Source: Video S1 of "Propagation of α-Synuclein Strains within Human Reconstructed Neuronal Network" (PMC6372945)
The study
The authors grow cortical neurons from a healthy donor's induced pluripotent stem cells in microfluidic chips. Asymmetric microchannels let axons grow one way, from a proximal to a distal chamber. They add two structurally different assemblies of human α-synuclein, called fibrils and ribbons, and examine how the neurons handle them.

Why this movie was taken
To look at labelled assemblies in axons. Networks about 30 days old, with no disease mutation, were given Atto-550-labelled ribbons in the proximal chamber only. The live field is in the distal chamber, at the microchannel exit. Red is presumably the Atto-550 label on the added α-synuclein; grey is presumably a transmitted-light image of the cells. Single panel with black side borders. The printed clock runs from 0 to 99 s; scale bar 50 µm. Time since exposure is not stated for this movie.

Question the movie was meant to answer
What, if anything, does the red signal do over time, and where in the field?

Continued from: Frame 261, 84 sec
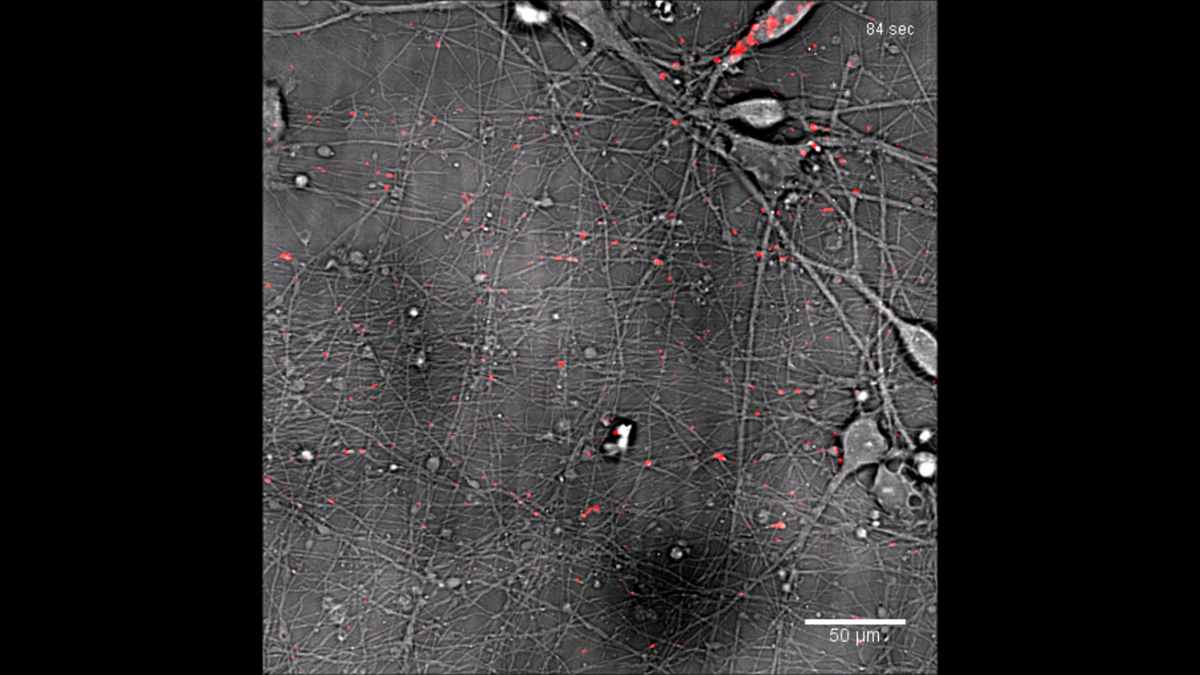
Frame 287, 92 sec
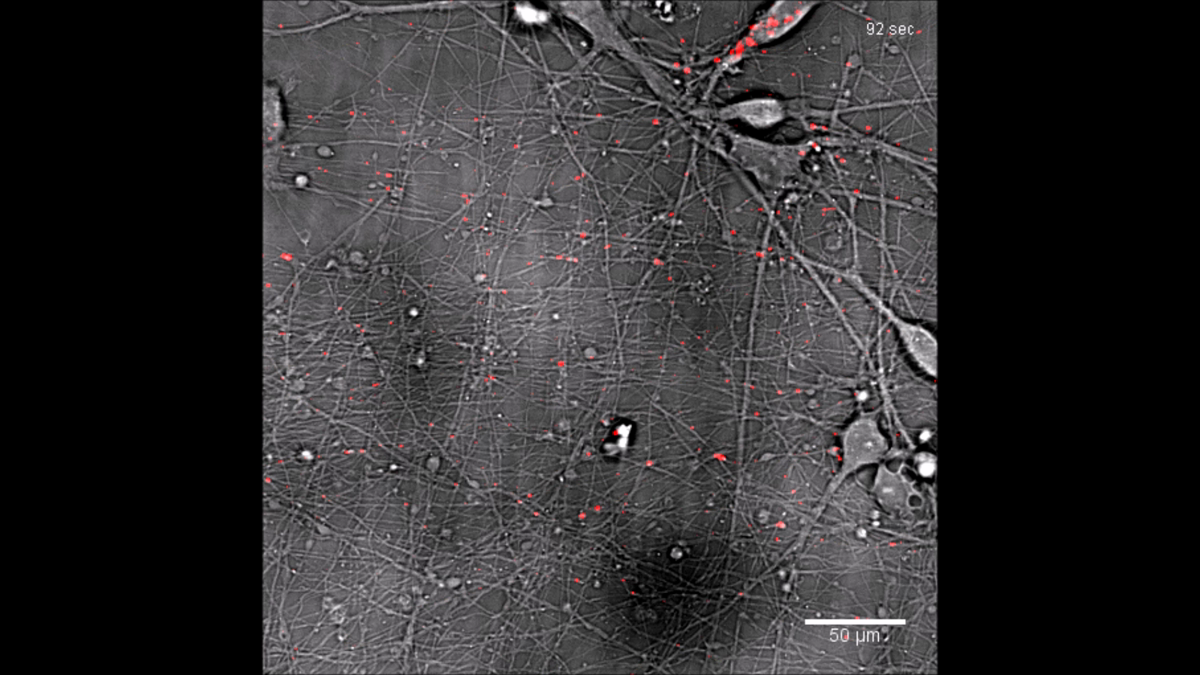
Two bright labelled puncta beside the thick processes near the paired somata leave rest within about a second of each other and run in nearly opposite directions. One, probably the upper-mat punctum that crossed the thick process, barely moves for about four seconds, then covers some 12 µm toward the tip of the packed cell, passing beside a parked neighbour. The other creeps, then travels about 10 µm away from the somata, mostly between 89 and 91 s. Opposite departures rule out drift and fit separate motor teams on separate tracks. The first stops well short of the packed cell, so its approach is not evidence of delivery.

Beside the most distal neuron, traffic crosses on an oblique group of fibres. One small punctum runs some 30 µm up toward that cell's side while a slower one descends about 20 µm at 2-3 µm/s. They pass without stopping, so the group probably holds axons of different polarity, or cargo driven by opposite motors.

Many bright mat puncta stay fixed, and the packed cell's label regroups without clear loss.

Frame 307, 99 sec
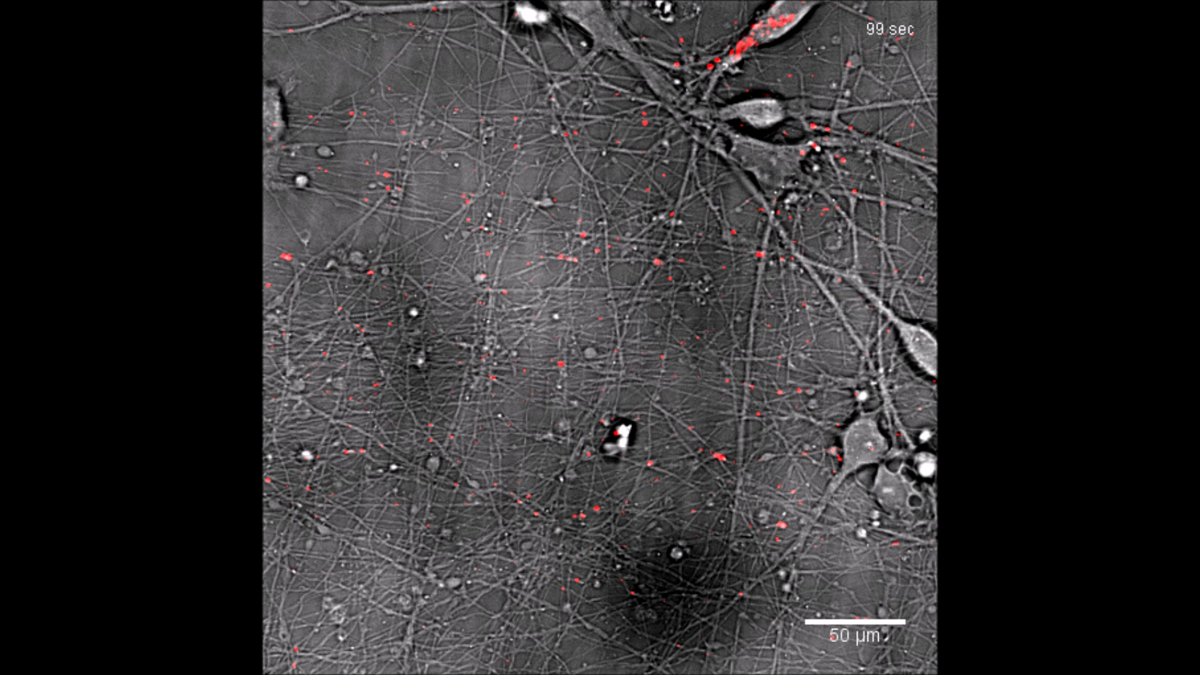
Labelled cargo keeps moving in opposite directions on separate tracks. The upper-mat punctum goes on at about 2 µm/s from the start, then slows, advancing roughly 12 µm to near the packed cell's tip, farther than where I left it "well short". It ends close to a parked punctum there, but neither entry nor transfer is seen, and it could still be on a passing axon.

Beside the nearby thick processes, a bright punctum creeps 5-6 µm away from the paired somata. A smaller one runs about 24 µm the other way and draws level a few micrometres from it. Their opposed motion fits independent motor teams on adjacent fibres. Far out in the mat, a bright punctum runs past a large parked one and covers over 50 µm at a steady 8 µm/s toward the distal-cell side. It follows the path of the long runner that crossed this part of the mat between 67 and 77 s, so that axon or bundle probably carries repeated traffic one way. Bright cargo is not inherently slow.

Many bright mat puncta stay fixed throughout. The packed cell's label looks more continuous, but similar fluctuations came earlier, so new uptake is not established.

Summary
Human neurons form a mat of neurites at the microchannel exit, where Atto-550-labelled α-synuclein is already present at 0 s as discrete puncta. Many puncta, including about half of the 40 brightest, hold position through 99 s, as if docked, stalled or stuck to surfaces. Others run along neurites in both directions, probably as endosomal or lysosomal cargo pulled by microtubule motors, although no membrane or motor marker confirms this.

Traffic ranges from creeping to about 8 µm/s, and many puncta alternate between rest and movement. The best example rests in the upper mat until about 28 s, moves 10 µm, halts until about 52 s, crosses a thick process around 77-84 s and ends near the packed cell's tip at 99 s. It covers roughly 95 µm, with only 1-2 µm of backward slip. Others barely stop: one small punctum crosses most of the field, roughly 300 µm in 50 s, apart from a brief gap in its track. One distal cell stays packed with label, and its share of the total signal stays near 17-20%.

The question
The label partly moves and partly stays. Moving puncta travel along fine neurites across the mat and beside the distal cell processes, in opposite directions and with staggered starts, which argues against drift or flow. They pass parked puncta, and one another, without lasting hindrance. The packed cell's label only rearranges; its rises and dips follow the whole field, so they probably reflect focus or display.

The movie answers this clearly for motion and location, but only partly for mechanism. The cells appear as one still picture, so only the label can report change. Fibre origin and polarity are unknown, so anterograde and retrograde transport cannot be separated. Entry into the chamber preceded recording, and no transfer between cells is seen. The companion recording shows a similar mixture of parked and running puncta, so the frames cannot verify ribbons rather than fibrils.

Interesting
1. One cargo keeps its direction through repeated pauses, one lasting about 20 s. This could mean that tethering or fluctuating motor engagement, rather than kinesin-dynein switching, controls its progress. Confidence in its identity is good, because it can be followed at every time point; confidence in the cause is low. A lysosome marker and dynein or kinesin inhibition would test it.

2. Runs toward the distal-cell side are faster (median net speed about 2.6 µm/s, against 1.7 µm/s the other way) and include most of the fastest. If those fibres come from the channels, this could be kinesin outpacing dynein. The fastest runs also exceed the roughly 1.1 µm/s reported for fibril puncta in human neurons in microchannels (PMC12009960). Among moving puncta, brightness does not predict speed. Confidence is low: polarity is untraced and tracks fragment. Labelling proximal axons and microtubule plus ends would help.

3. One elongated distal cell is packed with label while its neighbours have little. It may be a different cell type, an unhealthy cell, or one that received more label. The contrast is clear, the cause is not. Cell-type and viability markers, surface-label quenching and a control with axons severed or absent would separate uptake, surface binding and channel leakage.

